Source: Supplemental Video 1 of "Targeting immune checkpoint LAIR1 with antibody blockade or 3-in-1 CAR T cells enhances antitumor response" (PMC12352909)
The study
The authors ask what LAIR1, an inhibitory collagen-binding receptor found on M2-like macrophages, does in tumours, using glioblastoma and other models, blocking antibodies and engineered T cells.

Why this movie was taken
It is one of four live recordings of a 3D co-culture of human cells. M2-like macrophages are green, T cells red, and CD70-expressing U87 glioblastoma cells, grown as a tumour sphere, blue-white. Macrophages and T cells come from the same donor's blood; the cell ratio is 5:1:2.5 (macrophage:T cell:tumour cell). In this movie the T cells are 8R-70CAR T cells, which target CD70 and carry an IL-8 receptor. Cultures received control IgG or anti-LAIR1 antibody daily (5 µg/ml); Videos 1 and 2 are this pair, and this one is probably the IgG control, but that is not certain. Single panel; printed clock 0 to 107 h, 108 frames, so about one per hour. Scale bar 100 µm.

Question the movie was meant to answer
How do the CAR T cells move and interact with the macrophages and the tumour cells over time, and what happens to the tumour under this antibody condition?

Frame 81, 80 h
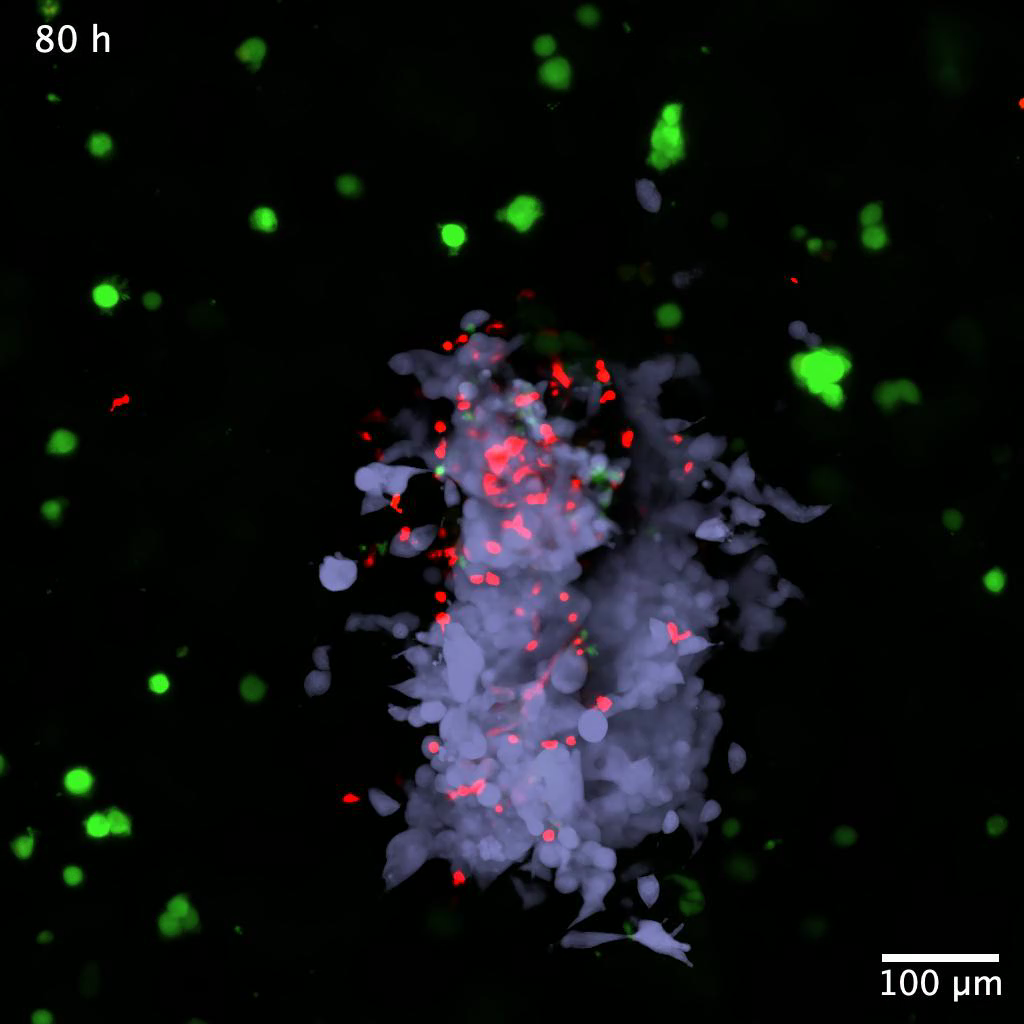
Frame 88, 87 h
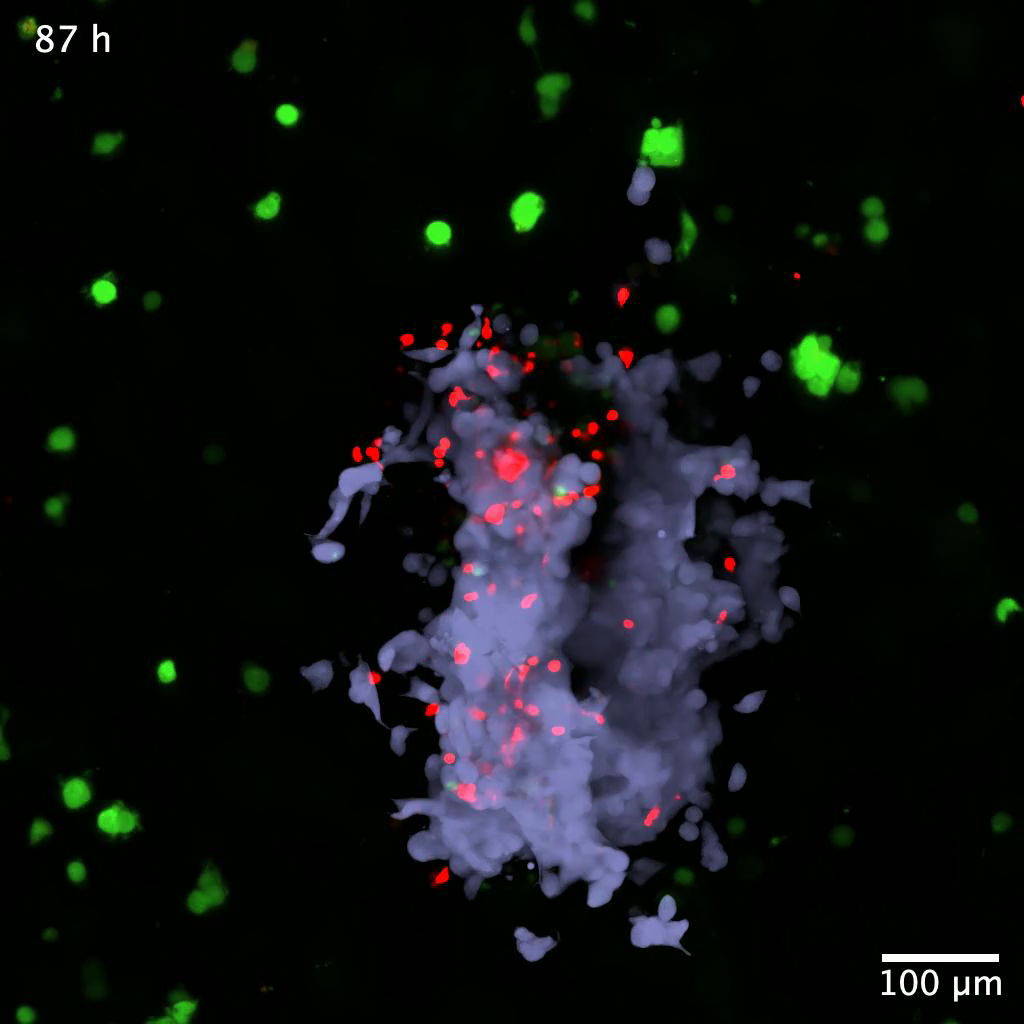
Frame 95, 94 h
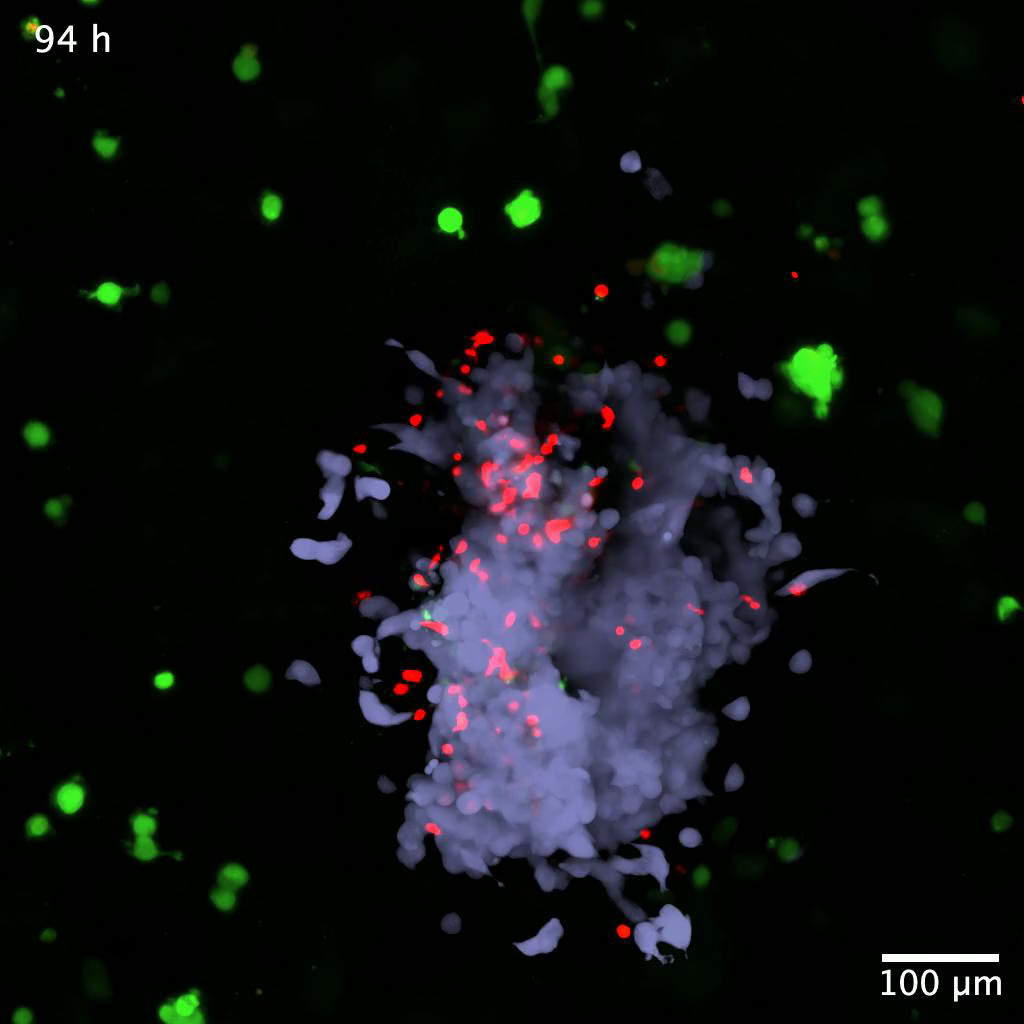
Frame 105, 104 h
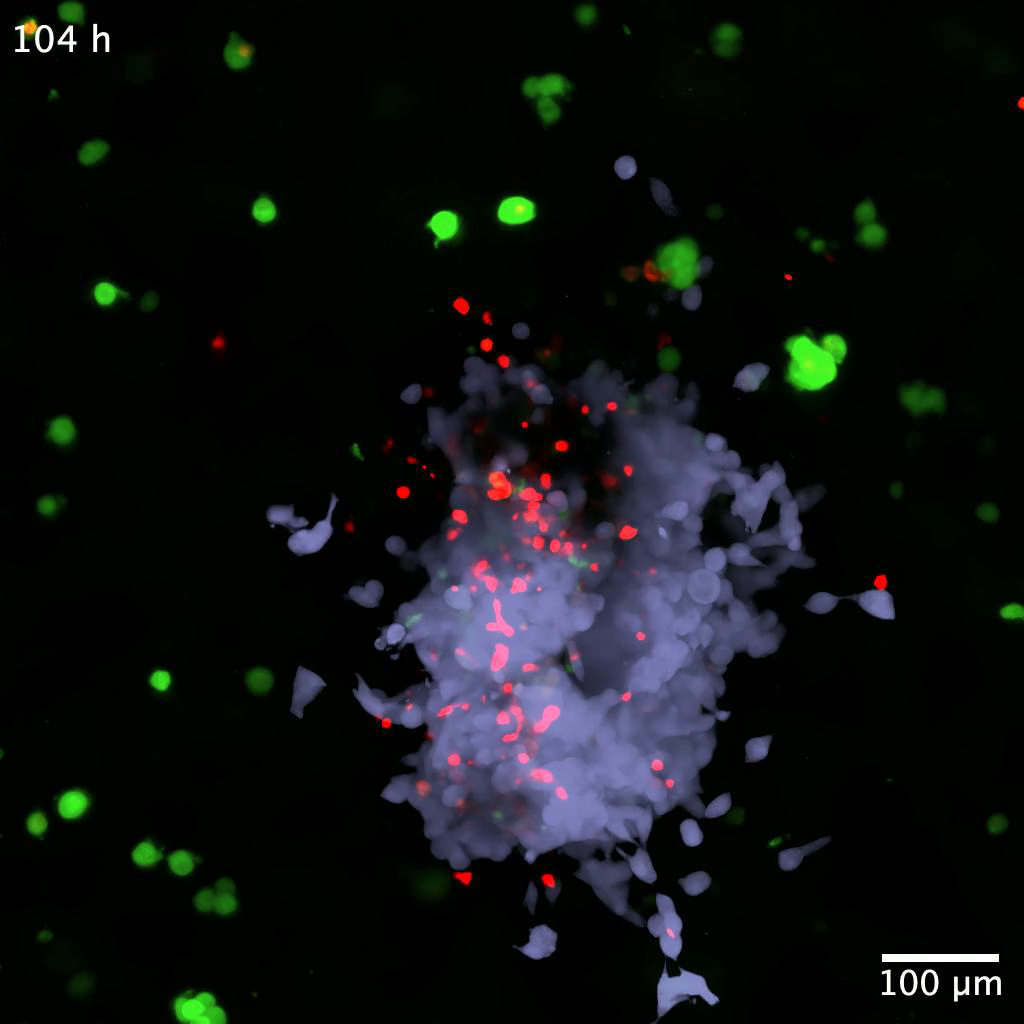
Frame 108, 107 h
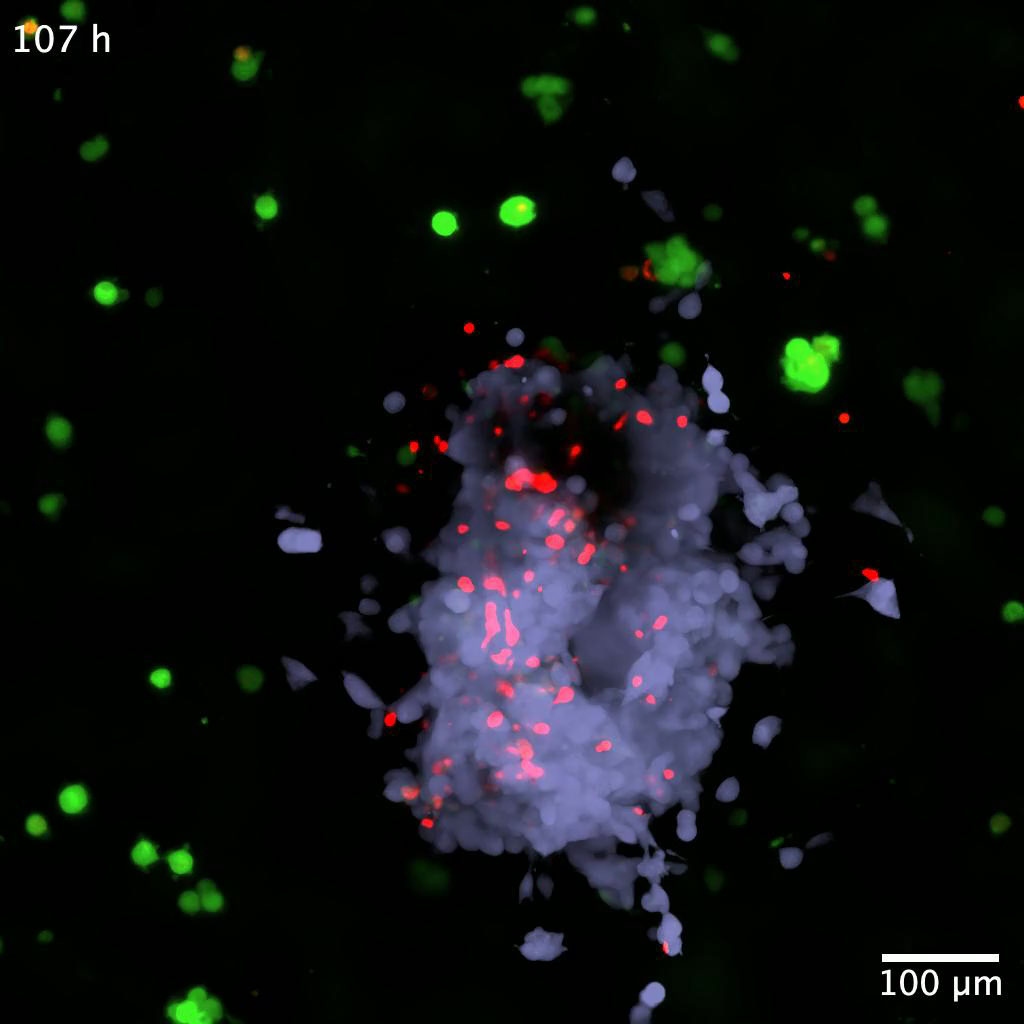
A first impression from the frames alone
A cavity opens in the most T-cell-crowded lobe about 65 h after the T cells first grouped there. Seen: T cells group on this lobe by 25-29 h, but it stays cohesive through repeated crowding. It then breaks into small bodies at 93-94 h and opens at 98-104 h, with the deepest part still open at 107 h. Inference: the long lag followed by regional failure could mean a killing threshold (accumulated sublethal hits, or enough T cells per target), slow loss of matrix or adhesion, or late bystander death from cytokines or nutrient lack. Steady one-by-one killing from 29 h would be expected to erode the lobe more gradually. Focus and brightness matching may exaggerate the size of the cavity.

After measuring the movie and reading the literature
T-cell-crowded tumour lobe erodes, then opens a cavity
In one tumour sphere, the lobe that engineered T cells crowded most was worn away over about 35 hours and then opened into a hole, so the late hole ends a gradual loss rather than being a sudden collapse after a long wait.

What cannot be tested comes first: there is no death dye, no z-stack and only one sphere per condition, so killing is inferred. What is seen is loss of tumour signal where T cells crowd.

A cavity does open in the upper lobe. In a drift-corrected box, tumour signal fell from 156 at 61 h to 27 at 100 h while a lower-lobe box held at 140-161. Nine of 58 interior tiles were lost, in one patch, against 0 of 15, 0 of 89 and 0 of 83 in Videos 2-4. This held over 18 settings, with stray control losses of at most 1 of 39 and 2 of 158. Small bodies are visible at 93-101 h, but a blob counter did not confirm them.

The first reader's timing does not hold. Heavy crowding in this box began near 49 h. Signal then declined from about 59-67 h and steepened at 94 h. Tiles were lost one after another between 72 and about 100 h. This is gradual erosion with a faster ending.

The link to T cells is supported. Within the upper lobe, 8 of 11 crowded interior tiles were lost against 1 of 7 less crowded; across 58 interior tiles the association beats shifted and mirrored T-cell maps (p = 0.003). Against a simple dose rule, only 1 of 2 hotspots failed: 0 of 2 crowded lower-lobe tiles were lost despite cumulative loads like those of lost tiles, and the dose response falls again in the most crowded class.

Other results also cut against the reading. A dark patch at the same site at 10-15 h filled when the field was re-set at 16 h, and the right lobe darkened and recovered with few T cells, so tilt or depth can mimic a cavity. Video 3 opens smaller, mostly transient holes with almost no T cells. The movie appears histogram-matched: tumour area varies by under 1% at every threshold. That cannot reverse brightness order between regions, which did reverse, but it can distort cavity size.

The paper identifies this sphere as anti-LAIR1, not IgG. It plots to 72 h, and keyword searches found no cavity. Its flat area curve in Figure 3K, with a step near 16 h, resembles the constant area of the distributed movie; raw stacks should be checked.

The nearest opened paper, PMC9166723, already shows T-cell accumulation followed by density-dependent spheroid fragmentation; PMC8410835 shows additive killing. Verdict: a real, gradual, probably T-cell-driven regional loss in one sphere; a new case of a known kind. A killing threshold is not shown.

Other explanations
1. Sphere tilts, rounds up or leaves the stack (about 0.15-0.2). FOR: a dark patch at the same site at 10-15 h (dark fraction 0.35-0.44) was filled (0.00) after the 15 to 16 h re-setup, when the field jumped about 40 px and the view changed; the dim right lobe darkened to 0.54 at 79 h and recovered to 0.10 by 100 h with few T cells; the bottom margin also dims late with few T cells (a check map). AGAINST: lateral drift at 93-108 is about 3 px, T cells remain visible in the void, bodies appear, the projection spans 150 µm. Untestable without z-stacks.
2. Display scaling alone (under 0.05). Histogram matching is strongly indicated but cannot reverse order between regions; it can alter cavity size in either direction.
3. Hole opening by tumour-cell movement without antigen (about 0.1-0.15 as main cause). FOR: Video 3 holes. AGAINST: smaller and mostly transient; 0 of 89 interior tiles finally lost.
4. Sublethal-hit threshold, or bystander cytokine death: not separable here (hourly frames, no death reporter, T-cell number rising at the same time). The surviving hotspot speaks against a simple cumulative threshold.
5. Matrix or collagen loss under anti-LAIR1: no collagen signal, untested.
Rivals may act together.

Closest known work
PMC9166723 (opened, passages), the nearest: T cells accumulate on B16 spheroids by positive feedback, cluster, and fragmentation probability rises with T-cell number beyond independent killing. Same: accumulation, then density-dependent fragmentation. Differs: mouse CTL in microfluidic droplets, many replicates, no macrophages described in the passages read, whole spheroid. Left as new: only that, within one glioblastoma sphere with CAR T cells, macrophages and anti-LAIR1, one of two crowded regions is lost while the other survives.
PMC8410835 (opened, passages): additive cytotoxicity by serial sublethal perforin hits, favoured by high local T-cell density and swarming. Same: density and delay. Differs: single-cell reporters, 24-48 h assays.
PMC7669268 (opening of abstract only, a check, not opened): CTL swarm on tumour masses by CCL3/CCL4.
PMC12352909 (source, opened): see above.

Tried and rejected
Total tumour area and mean brightness over time: uninformative because held constant by processing. Blob counting for fragments: failed to detect visible bodies, discarded. Background-offset shift near 70 and 93 h: median dark-pixel blue stayed near 0, a coarse test; consecutive-frame histogram jumps at frames 70, 71, 93 and 94 remain unexplained. Naive tile p-values replaced by a shift-and-mirror null. First array script ran out of memory and was rerun at half resolution.

